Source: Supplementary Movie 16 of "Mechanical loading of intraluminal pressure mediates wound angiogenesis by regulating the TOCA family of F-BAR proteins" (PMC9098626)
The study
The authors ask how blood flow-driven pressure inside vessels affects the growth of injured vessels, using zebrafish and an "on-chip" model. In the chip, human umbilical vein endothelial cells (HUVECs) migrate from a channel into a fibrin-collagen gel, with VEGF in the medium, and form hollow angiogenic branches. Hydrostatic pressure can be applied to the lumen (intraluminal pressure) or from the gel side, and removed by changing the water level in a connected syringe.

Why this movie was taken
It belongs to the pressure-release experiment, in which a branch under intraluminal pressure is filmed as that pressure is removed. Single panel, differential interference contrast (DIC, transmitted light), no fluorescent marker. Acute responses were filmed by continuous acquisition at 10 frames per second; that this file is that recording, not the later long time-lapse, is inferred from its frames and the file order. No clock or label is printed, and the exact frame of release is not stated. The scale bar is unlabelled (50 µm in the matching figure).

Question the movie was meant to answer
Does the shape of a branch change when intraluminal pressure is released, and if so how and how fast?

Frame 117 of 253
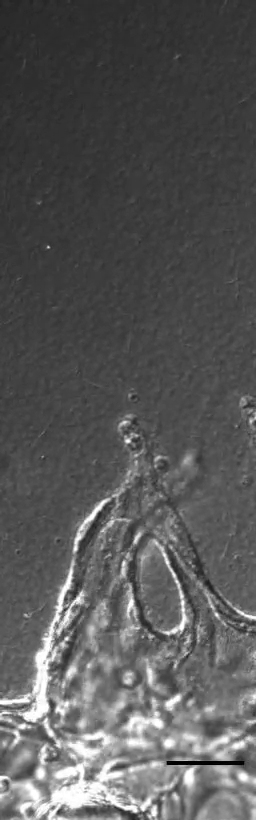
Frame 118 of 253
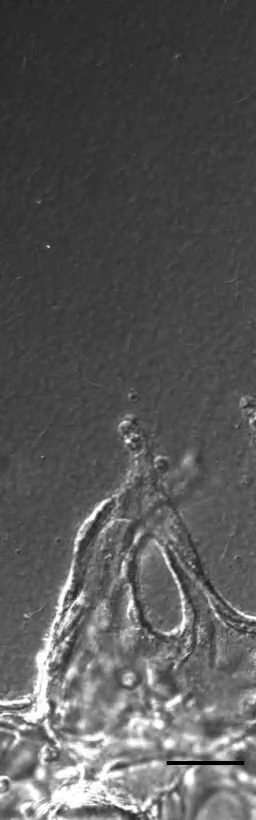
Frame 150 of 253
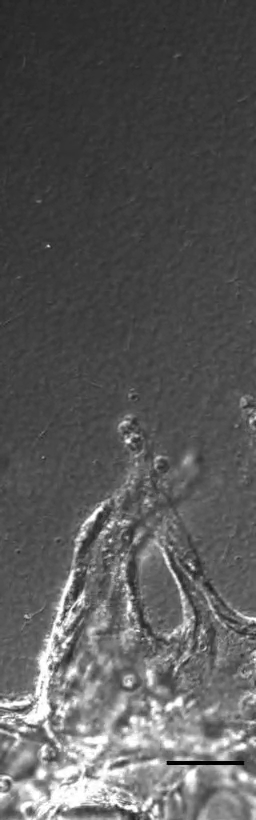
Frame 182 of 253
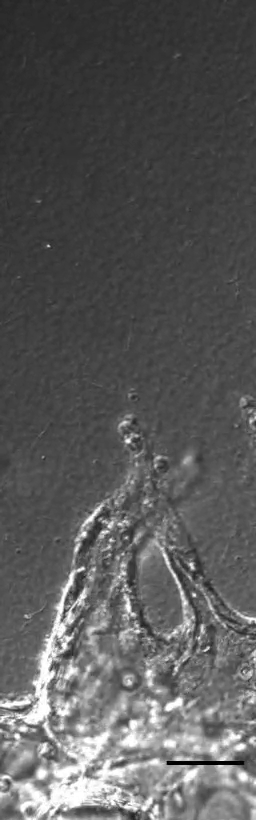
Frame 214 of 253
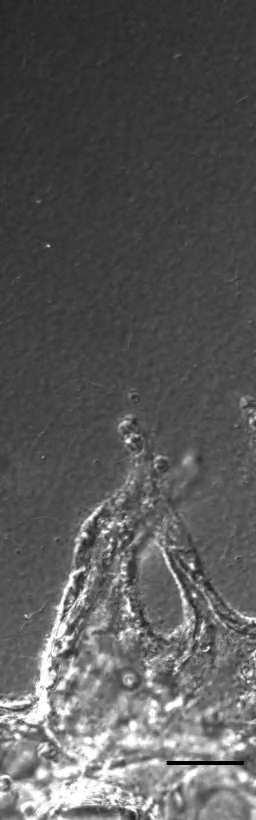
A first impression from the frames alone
Endothelium roughens in two phases: an immediate thickening, then seconds of granulation and beading after the outline has settled. Seen: the thin parallel wall contours become a thick ragged band between frames 115 and 118. Granules and beads then keep building through frames 150-246, although the outline is nearly steady from about frame 150. Bodies in the gel do not change in the same way. Known: cells that lose stretch or membrane tension can store surplus surface as folds, blebs or invaginations, and some curvature-sensing proteins bind membrane more readily at low tension. Inference: fast passive slackening is followed by a slower cellular packing of membrane or cortex, which could link pressure loss to a change in cell behaviour. The two timescales are not explained by recoil alone.

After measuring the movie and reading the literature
Deflated vessel branch keeps roughening for seconds
In one movie of a lab-grown blood vessel branch losing its inner pressure, the branch shrinks almost at once, but small bright spots in its cells go on gaining contrast for about ten more seconds, for reasons the movie cannot settle.

Two limits come first. The delay rests on one branch in one movie, and the only other acute shrinkage, Movie 14, does not show it. No test available here identifies the spots or excludes vertical movement.

Within that limit, part of the observation holds. On pressure release the branch recoils at frames 115-118, and five landmarks complete 90% of their travel by frames 125-147. Fine texture then keeps rising in all four tissue regions fitted, reaching 90% at frames 205-229. At the stated 10 frames per second this is roughly 1-3 s against 9-11 s, although the 253 frames do not match the stated 20 s. Thirty of 77 tissue spots gain at least half of their contrast late, at scattered times; none of 66 gel spots does. The codec refresh leaves the texture unchanged.

Other measurements cut against the first reader. Most spots, 47 of 77, are not late. In the central tissue their number rises soon after release and is then nearly flat, so the late change is mainly contrast. Immediate roughening is not seen in the upper flank, where fine contrast first falls, and the oval's left rim never builds texture. The upper flank still creeps while its texture rises, so those two are not separable. Edge strength of bodies near the branch changes, showing local focus shift.

Movie 14 gives limited support for beading with shrinkage: right-wall spot count goes from 95-100 to 126-140, but wall texture and spot contrast do not rise. Movie 17 opens smoother, yet below the pre-release baseline, so reabsorption is not shown.

My preferred reading is storage of surplus membrane and water, at about 0.55. Stretch release in fibroblasts makes membrane reservoirs, and poroelastic gel outflow makes water-filled dilations (PMC4490354); the fibrin-collagen gel could act similarly, which is inference. Slow passive relaxation could explain the delay, so active cellular packing is not required. Movement into focus remains a strong rival at about 0.33.

The paper states immediate shrinkage and later regrowth. Fig. 3j displays the granular wall without labelling or measuring it, and Supplementary Fig. 7 does not address it. What is left as new is a delayed contrast gain in one depressurised endothelial tube. Fast 3D imaging of membrane and fluid dyes over several releases would decide between membrane storage and focus.

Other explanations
1. Axial movement bringing existing granules into focus: about 0.33 as main cause. FOR: 47 of 77 final spots are not late; spot number is nearly flat while contrast rises; edge strength falls in three bodies near the branch. AGAINST: one bead brightens beside a rim with steady edge strength (38-41); rise times scatter over about 100 frames; gel spots 0 of 66.

2. Slow viscoelastic or poroelastic gel recoil crowding the wall (about 0.4 as driver of the delay; overlaps with rival 1 and the best explanation). FOR: slow tail of displacement (90% as late as 147); upper-flank creep coincides with its texture rise. AGAINST: other landmarks settle well before texture half-rise in two regions (166, 180).

3. Active bleb formation by cortex contraction (about 0.2 as driver). FOR: staggered rises. AGAINST: no retraction cycles seen by eye; no inhibitor test.

4. Video compression (about 0.03). AGAINST: no change at the refresh.

5. Injury or death (about 0.05). AGAINST: the branch later elongates in Movie 17.

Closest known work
PMC4490354 (opened, passages) is nearest. SAME: stretch release makes membrane reservoirs; water confinement or poroelastic outflow makes vacuole-like dilations; reabsorption takes minutes. DIFFERS: fibroblasts on flat substrates, formation almost instantaneous. LEFT AS NEW: a delayed gain of spot contrast in one endothelial tube after loss of lumen pressure, identity unknown.

PMC10569792 (opened, passages): evaginations on stretch release, delayed actin recruitment, Arp2/3-dependent resorption with half-life about 17 s in NHDF. DIFFERS: about 100 nm structures that shrink over such times.

PMC9944300 (opened, passages): endothelial giant vacuoles; grow under a pressure drop and shrink on its removal, the opposite sign.

PMC7007555 and PMC7603353 (abstracts only): compression-induced blebs in Dictyostelium; endothelial blebbing with Marcksl1 overexpression.

Seven searches listed no paper on delayed beading in a depressurised endothelial tube.

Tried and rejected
Codec build-up: rejected. Global focus drift: not supported by gel spots (0 of 66), but local focus shift remains open. Rim beading: against, HP falls and stays low. Steady increase of bead number: against, between-tissue count plateaus early. Movie 14 as support for the delay: against, no later rise; its median spot contrast was 45.9, 34.1 and 35.1 before (frames 33, 63, 93) and 42-48 after, and frames 97-118 are blurred. Movie 15 as a reversal test: uninformative, wall texture 13.1-13.5 throughout. Movie 13 texture: unusable, gel texture also rises from 6.2 to 10.0. Movie 17 as proof of reabsorption: withdrawn, its contrast is below the pre-release baseline. Optical flow in the between-tissue after about frame 140: discarded as confounded by changing spots.

